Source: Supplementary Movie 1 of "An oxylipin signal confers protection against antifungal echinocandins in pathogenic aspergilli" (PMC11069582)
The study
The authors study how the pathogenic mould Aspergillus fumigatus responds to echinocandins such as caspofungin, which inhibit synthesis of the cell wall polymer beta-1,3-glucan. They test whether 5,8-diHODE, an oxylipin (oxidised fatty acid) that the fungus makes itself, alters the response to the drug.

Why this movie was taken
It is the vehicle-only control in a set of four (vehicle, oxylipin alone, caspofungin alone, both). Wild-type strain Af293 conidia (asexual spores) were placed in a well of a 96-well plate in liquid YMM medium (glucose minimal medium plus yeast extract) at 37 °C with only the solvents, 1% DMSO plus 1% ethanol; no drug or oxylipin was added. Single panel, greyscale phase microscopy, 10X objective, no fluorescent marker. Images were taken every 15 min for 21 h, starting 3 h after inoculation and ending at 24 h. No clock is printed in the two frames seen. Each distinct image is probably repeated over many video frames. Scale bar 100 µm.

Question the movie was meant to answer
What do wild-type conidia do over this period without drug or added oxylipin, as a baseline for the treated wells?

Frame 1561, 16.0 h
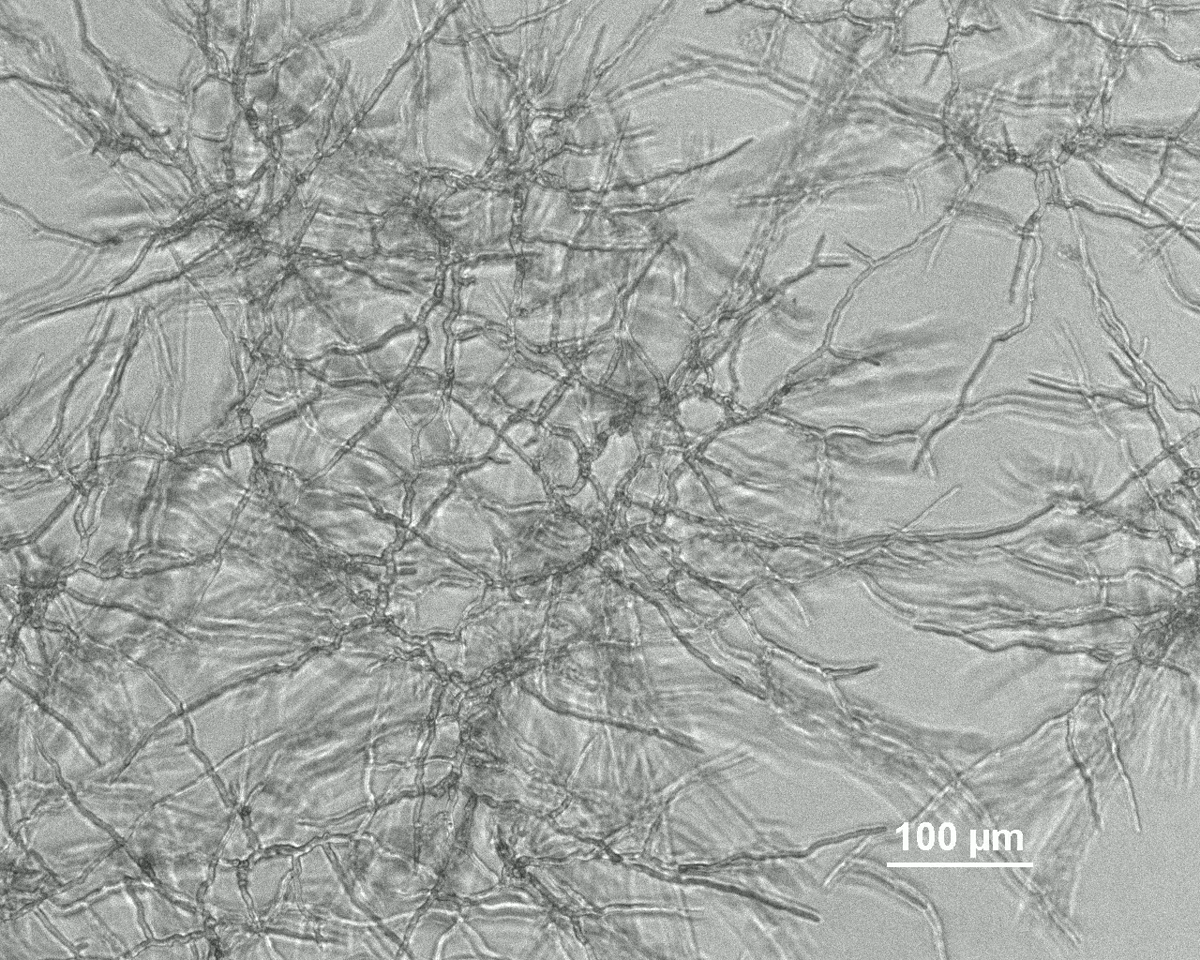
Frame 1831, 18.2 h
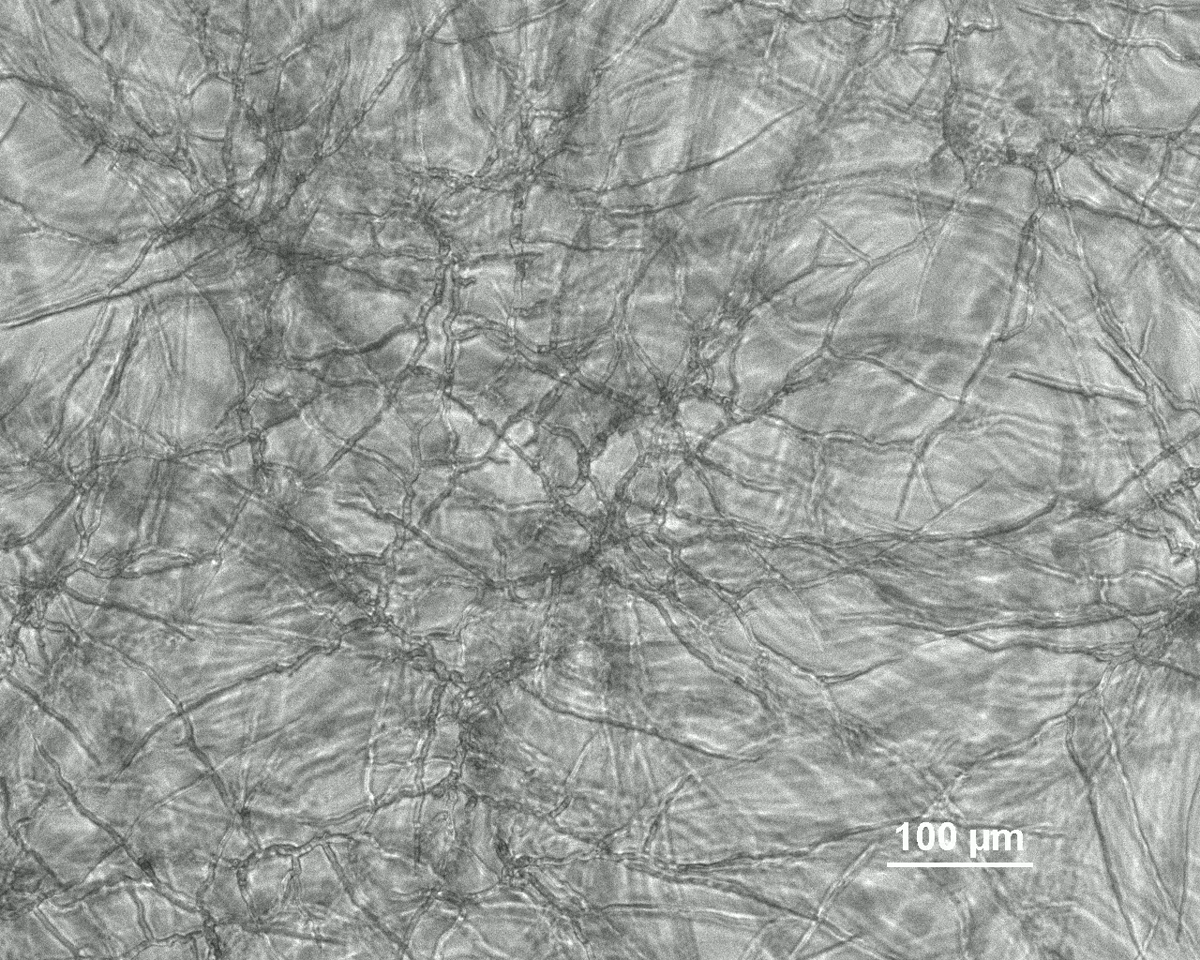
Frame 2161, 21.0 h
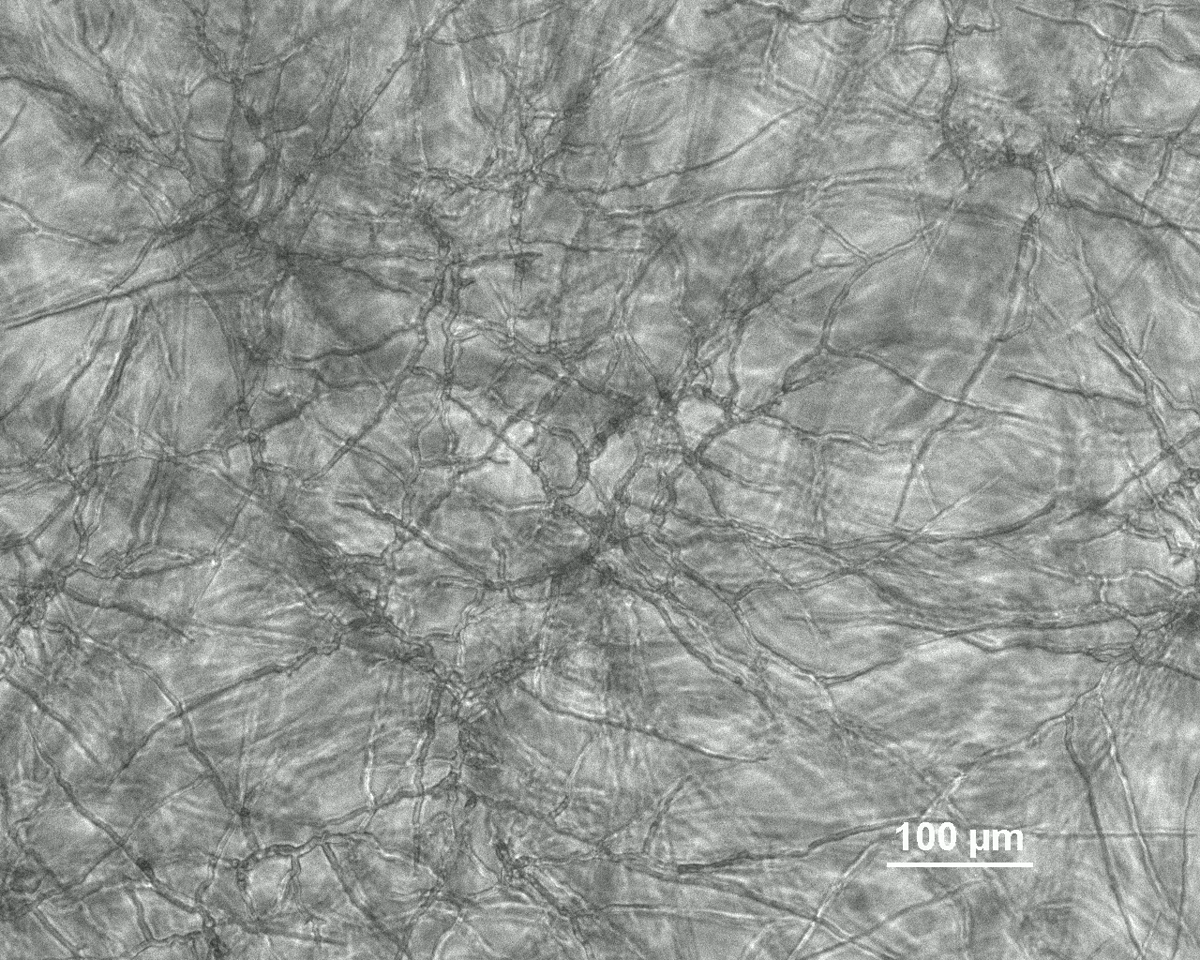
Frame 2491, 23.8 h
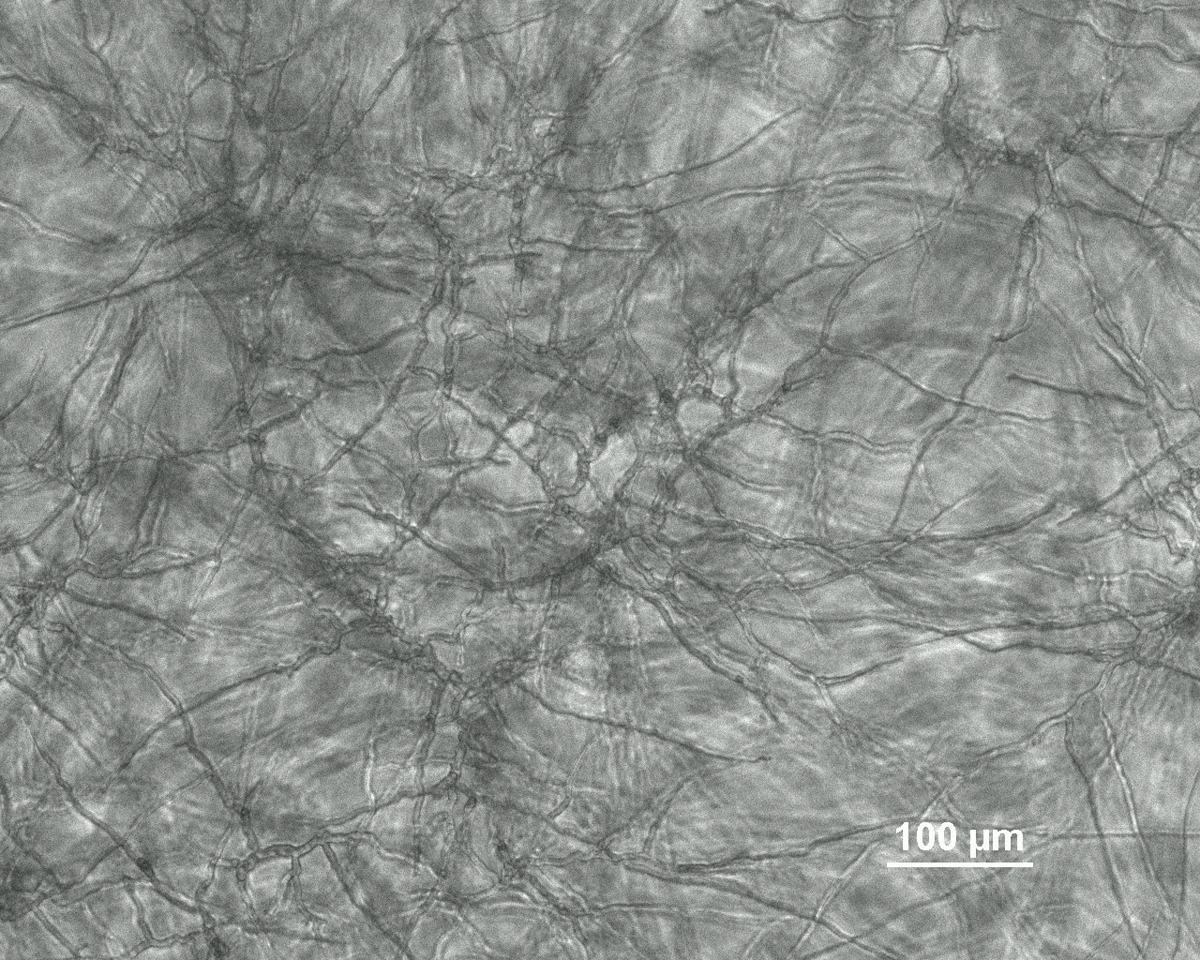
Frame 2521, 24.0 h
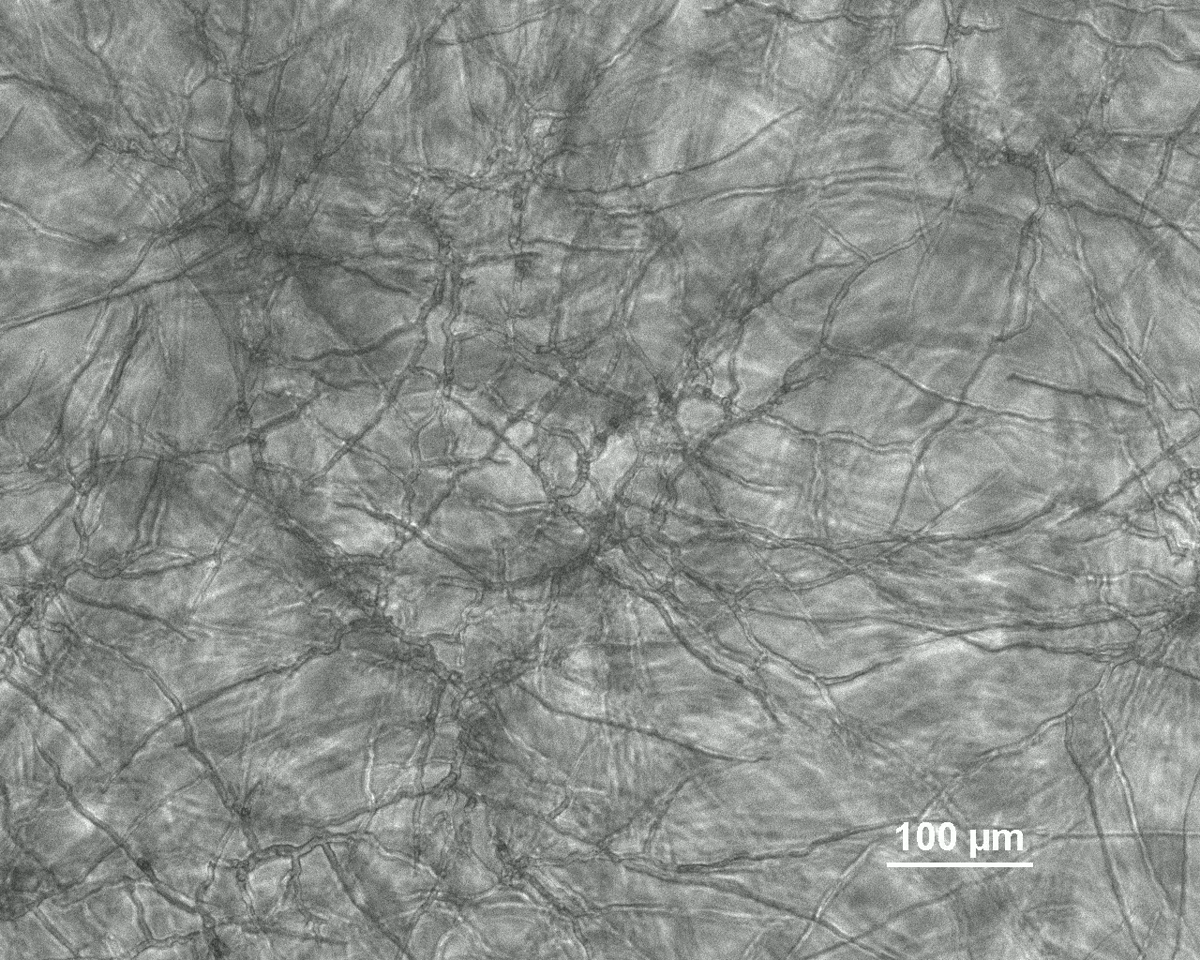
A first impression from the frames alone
Compact dark spiky tuft that appears late and persists. Seen: a small dark tuft with short downward spikes becomes recognisable after about 16.8 h, is clear by 19-20 h and stays to 24 h. Neighbouring hyphae have nothing like it. The notes do not describe it. Inference: it could be a burst of short, crowded branches from one stalled compartment, hyphae rising end-on, an early aerial or spore-bearing stalk base, or a point where overlying hyphae converge. Local hyperbranching in an untreated well would matter as background for the drug and oxylipin wells.

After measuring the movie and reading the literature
Late dark tuft is an early branch point
The one dark spiky tuft that seemed to appear late in this untreated mould culture is an ordinary branch point made hours earlier, with branches that leave the plane of focus and another hypha growing across it.

The first reader saw a small dark tuft with short downward spikes in the untreated well, recognisable after about 16.8 h, and wondered about a late burst of crowded branches. The tuft is there (1 of 1), but it is not late. One limit comes first: without a z-stack or stain, the direction and number of branches at this spot cannot be tested.

Stepping through the distinct images shows how it is made. A hypha grows down through this spot between 10 and 11.5 h. At 12.0-12.25 h a bump forms on its side, becomes a dark knob, and by 13.25-14 h blurred branches fan out to the right, out of focus. The parent then shifts a few pixels left. At about 15 h a horizontal hypha crosses just above and stops, giving the tuft its flat top. The kymograph shows one unbroken dark track from about 12.25 h to the end, and the knob is as dark at 13 h as at 20 h (-45 and -44 grey levels).

The spikes are the two walls of the older hypha. The lines can be followed from x 521 and 528 px at 13 h to 515 and 521 px from 15 h onward. Further down they fade; they do not lengthen. The lower edge of the dark area stays within 278-282 px from 15 to 24 h.

Would the measure catch real tufts growing? In the caspofungin movie dark area rose at 20 of 20 sites between 16 and 24 h, by 1.32 to 4.99 times; here it fell to 0.83. A rise alone proves little, since 12 of 20 dark sites in this same vehicle movie also rose by more than 1.25 times as the mesh thickened.

Some results go against a fully static node. It changes from round to wedge-like at 15-16 h, its right-hand wall line deepens at 15 h, and it darkens slightly between 18 and 22 h. One or two extra short branches therefore remain possible.

It is not unusual: nine sites in the field are darker at 20 h, and about five trace back to early branches or junctions. In Movie 2 about five of the seven darkest sites do so; Movies 5 and 6 are mixed.

The source paper plots average branching, including vehicle (Supplementary Fig. 1), and shows dark junctions in untreated mesh without comment (Figs 2a, 3d). A basal layer followed by vertical hyphae is described for this fungus in static liquid (PMC8389518). The reader's guesses of hyphae rising end-on and of overlap are partly right; hyperbranching and a stalk are not supported. The reader's own refutation test, that the tuft was part of the early branch system, is met.

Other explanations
1. Late burst of crowded short branches. For: dark, compact, short lines; reshaping at 15-16 h and slight darkening at 18-22 h. Against: present from 12.25 h; 24 h/16 h dark-area ratio 0.83 against 1.32-4.99 at 20 of 20 caspofungin sites; the spikes do not lengthen. Limit of this test: 12 of 20 dark sites in the vehicle movie itself also exceed 1.25 (median 1.3), as do 11 of 20, 19 of 20 and 16 of 20 in Movies 2, 5 and 6, because overgrowth fills the window. A high ratio is therefore not specific to tufts; only the lack of a rise is informative. Likelihood 0.05.
2. Base of an aerial or spore-bearing stalk. For: compact core, branches leaving focus. Against: starts at 12.25 h in submerged liquid, with no swollen stalk or head seen. Likelihood 0.02.
3. Chance overlap of unrelated hyphae, with no node. For: a hypha does cross and gives the flat top. Against: the core comes before the crossing by about 2.5 h. Likelihood 0.02 as sole cause; it does contribute to the shape.
4. Drift, refocus or video artefact. Against: drift at most 0.5 px per step and an unbroken track. Field contrast does fall late (19.4 to 16.6) and affects apparent darkness. Likelihood 0.01.

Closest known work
Nearest, PMC8389518 (opened, passages): review stating that A. fumigatus in static liquid forms a basal mycelium with hyphal branching, followed by vertical hyphal growth. Same: submerged culture, branches leaving the basal plane. Differs: population description, not one node. Left as new: nothing of substance.
PMC7557911 (opened, passages): 5,8-diHODE raises lateral branching, hyphae filmed every 15 min. Differs: induced branching along hyphae, no local tuft in controls in the passages read.
PMC5261818 (opened, passages): spontaneous branching under 5% in narrow channels; hyperbranching induced by neutrophils or plasma. Differs: stimulus and geometry.
PMC11069582 (source, opened): compact hyperbranched colonies under caspofungin. Differs: drug-treated and whole-colony.
PMC8545126 (search result only): morphotype with fewer vertically oriented hyphae; not opened.

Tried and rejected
Late hyperbranching (no outward growth, against 20 caspofungin sites that all grow). Uniqueness. Drift or splice. First node box misplaced by about 15 px, replaced in checks. Earlier claim that traceable nodes occur in all three other movies: narrowed to Movie 2 after recounting a check. Fixed-window darkness over seven nodes: weak, because neighbouring hyphae enter the window. Area ratio as a tuft detector: not specific in dense mesh, so used only to show absence of growth.

